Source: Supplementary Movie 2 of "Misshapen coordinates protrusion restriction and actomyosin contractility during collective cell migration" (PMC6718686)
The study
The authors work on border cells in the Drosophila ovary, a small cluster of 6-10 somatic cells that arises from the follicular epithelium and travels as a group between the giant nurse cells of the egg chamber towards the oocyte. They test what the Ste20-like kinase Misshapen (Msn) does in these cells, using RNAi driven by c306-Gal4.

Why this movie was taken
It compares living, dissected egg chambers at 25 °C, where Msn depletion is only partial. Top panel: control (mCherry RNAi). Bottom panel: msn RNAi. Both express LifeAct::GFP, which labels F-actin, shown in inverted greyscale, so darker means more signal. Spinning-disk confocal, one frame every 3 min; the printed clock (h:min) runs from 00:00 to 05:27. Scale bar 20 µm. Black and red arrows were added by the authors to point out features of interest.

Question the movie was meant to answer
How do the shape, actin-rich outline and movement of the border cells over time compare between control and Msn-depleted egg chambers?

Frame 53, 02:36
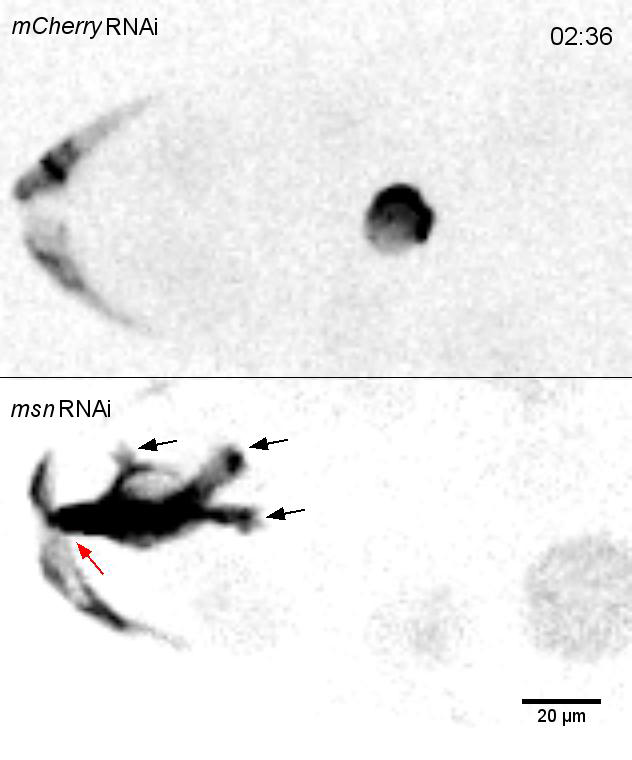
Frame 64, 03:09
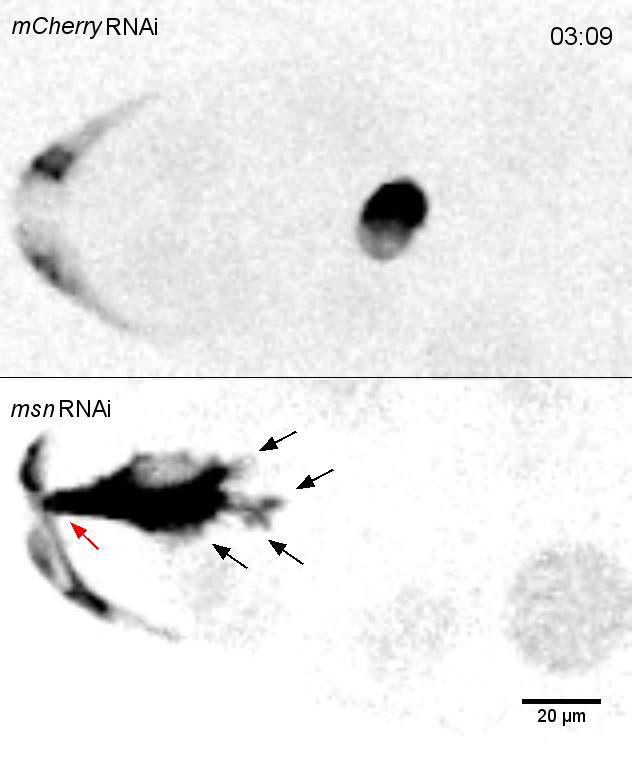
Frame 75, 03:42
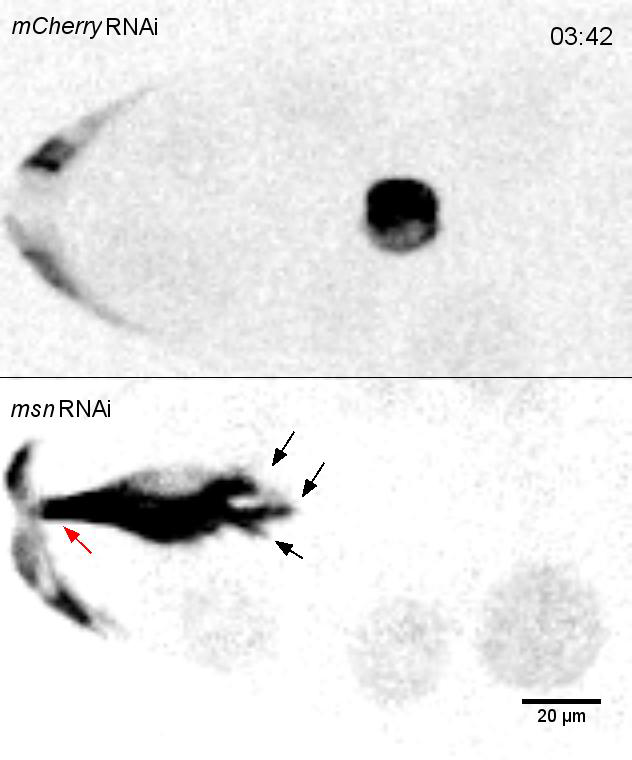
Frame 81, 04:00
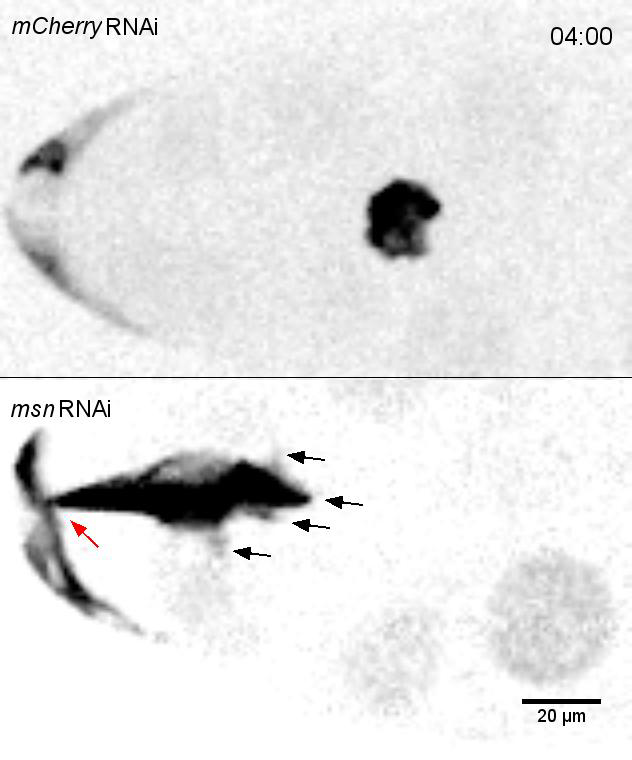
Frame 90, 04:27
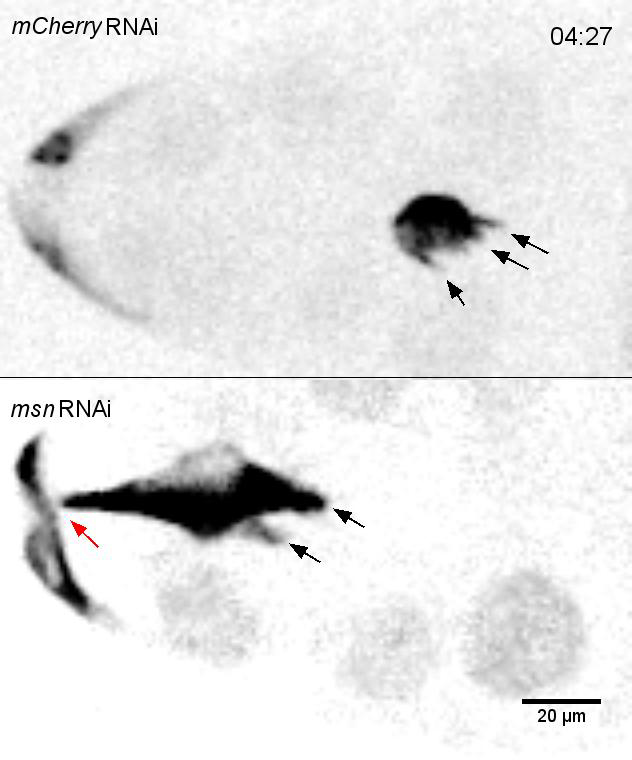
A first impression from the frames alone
The epithelium appears to bend inward at the tether, as if the tail bears load. Frames: from about 02:18, and clearly from 02:48, the upper and lower follicle-cell segments each bow outward and meet in an inward cusp at the tail's attachment. In the control, the anterior outline stays a smooth arc after the cluster has left. Inference: a local pucker at the attachment is what a pulled epithelium should look like, so the tail may be a load-bearing junction rather than a slack remnant. The notes treated tension as uncertain, and this is the only shape evidence for it in the movie. Alternative: two overlapping follicle cells or chamber tilt could produce the same outline.

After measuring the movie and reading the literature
Egg chamber wall dents where stuck cells attach
In two fly egg chambers whose border cells stayed stuck to the chamber wall, the wall outline has a shallow notch at the attachment, but the movies do not show that the cells are pulling it inward.

The tests that would establish load (cutting the tail, z-stacks, a tension or junction marker) cannot be run on these files, and the indirect tests mostly went against it.

Border cells depleted of Misshapen often fail to let go of the anterior follicular epithelium and trail a tail. The first reader saw the epithelium cusp inward at the attachment and took this as a sign of load.

The notch is there. In the one msn RNAi chamber its depth rises from about 1.0-1.6 µm at frames 30-45 to about 3-4 µm by frame 60, plateaus, and falls to about 2 µm after frame 100. Similar depths of 1.8-2.9 µm exist at frames 5-10, before any tail. The contrast with the control is weaker than stated: pole cells there are so dim that single-frame outlines fail, and only averaging makes the edge look convex or nearly so.

It is seen in 2 of 3 scorable tethered clusters: this one and Movie 5 (msn RNAi + MoeTD), where the bright band forms a V into the tail although dim tissue partly fills the outer notch. Movie 6 (RokCAT), tethered for a time, lacks it.

Does it report tension? Between frames 45 and 60 the notch hardly moved, while the flanking lobes moved outward by 5-7 pixels, more than a nearby nucleus drifted. At the same time the lower cell opens into two lamellae. That looks more like neighbours bulging around a narrowing stalk than a sheet drawn in. Depth rises with tail-plus-cluster length no better than with time (rho 0.48 and 0.45), is unrelated once detrended, and is inversely related after frame 66. It halves after the chamber shifts at frames 96-99 with length unchanged, which points to the viewing plane. In Movie 6 the broken tether stays near 37-41 µm for about 100 minutes; this weak natural cut shows no strong recoil, but genotype, sampling and an uncertain break time limit it. For tension stand the position of the notch and the cone in Movie 5.

I weigh bulging neighbours at 55%, section or dim cells at 23%, a loaded tail at 22%. These are inferences; no force was measured, and nothing here extends beyond the chambers counted.

The source paper scores the failed detachment and prints the indent in Fig. 2d without comment. I found no mention of epithelial deformation in what I read of the text, reviews and supplements, or in the nearest delamination paper opened, PMC9519887. Figs 1 and 3-6 and key myosin-detachment papers were not opened, so absence from print is provisional.

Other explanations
(a) Load-bearing tail puckers the epithelium, 22%. Required tests first: severing the tail, z-stacks, and a tension or junction marker; none can be run on these files. For: notch lies at the tail in 2 of 3 scorable tethered clusters; Movie 5 cone; overall rho 0.48 with length, though 0.45 with time alone. Against: outward lobe movement; plateau and inverse relation; halving after the frame 96-99 shift while length stays at 72-74 µm; Movie 6, tethered without a notch; and its remnant stays 37-41 µm in frames 43-76 (about 100 min), shortening only later to 31-33 µm by frames 82-85. That natural break is a weak test: other genotype, thin tether, 3-min sampling, and the tether already vanished and reappeared at frames 37-40, so the break time is uncertain and focus plays a part. (b) Optical section, tilt or dim cells, 23%. For: clipped display, halving at the chamber shift, and in Movie 5 a dim outer cell at the site in frames 50-66 no longer seen by about 72; its notch at frame 90 is 1.6 µm at threshold 50 but 4-5 µm at 160-200, so dim tissue fills it. Against: in the msn panel it survives thresholds 20-50 for about 50 frames.

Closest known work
Nearest opened: PMC6718686 (source; same chamber, reports that Msn-depleted clusters remain attached and that RokCAT but not MoeT556D rescues this). Left as new: only the notch in the epithelium at the attachment, not the attachment itself. PMC9519887 (opened, passages): live imaging of wild-type delamination and delamination-defective slbo and JAK/STAT-inhibited clusters; same process, no epithelial notch in the passages read. PMC8547955 (opened, passages): reviews delayed delamination after myosin or Fascin changes and effects on nurse-cell stiffness; different tissue. PMC13128136 and PMC5651909 seen only as abstracts. Majumder 2012 and Aranjuez 2016, cited there, were not opened and may show similar tethered clusters.

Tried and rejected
Contours at thresholds 70-100 jumped into gaps (up to 15 µm), so low thresholds were used. Frame-to-frame correlation of depth with length (r -0.44) is an artefact, since notch position enters both. Phase-correlation registration failed on a software argument; one nucleus centroid used instead. Control notches in single frames mostly vanish on averaging. Movie 5 at threshold 120 already gives 1.9-2.9 µm from frame 58 and 2.2-2.8 late (peak 3.5 at frame 76), so its onset depends on threshold. First Movie 6 remnant tracing was noisy and replaced by a check. My earlier draft read the nucleus comparison as an inward shift; rechecking the table shows mainly outward lobes, and the tension probability was lowered from 0.30 to 0.22. Movie 5 scale (3.8 px/µm) is assumed from Movie 6.

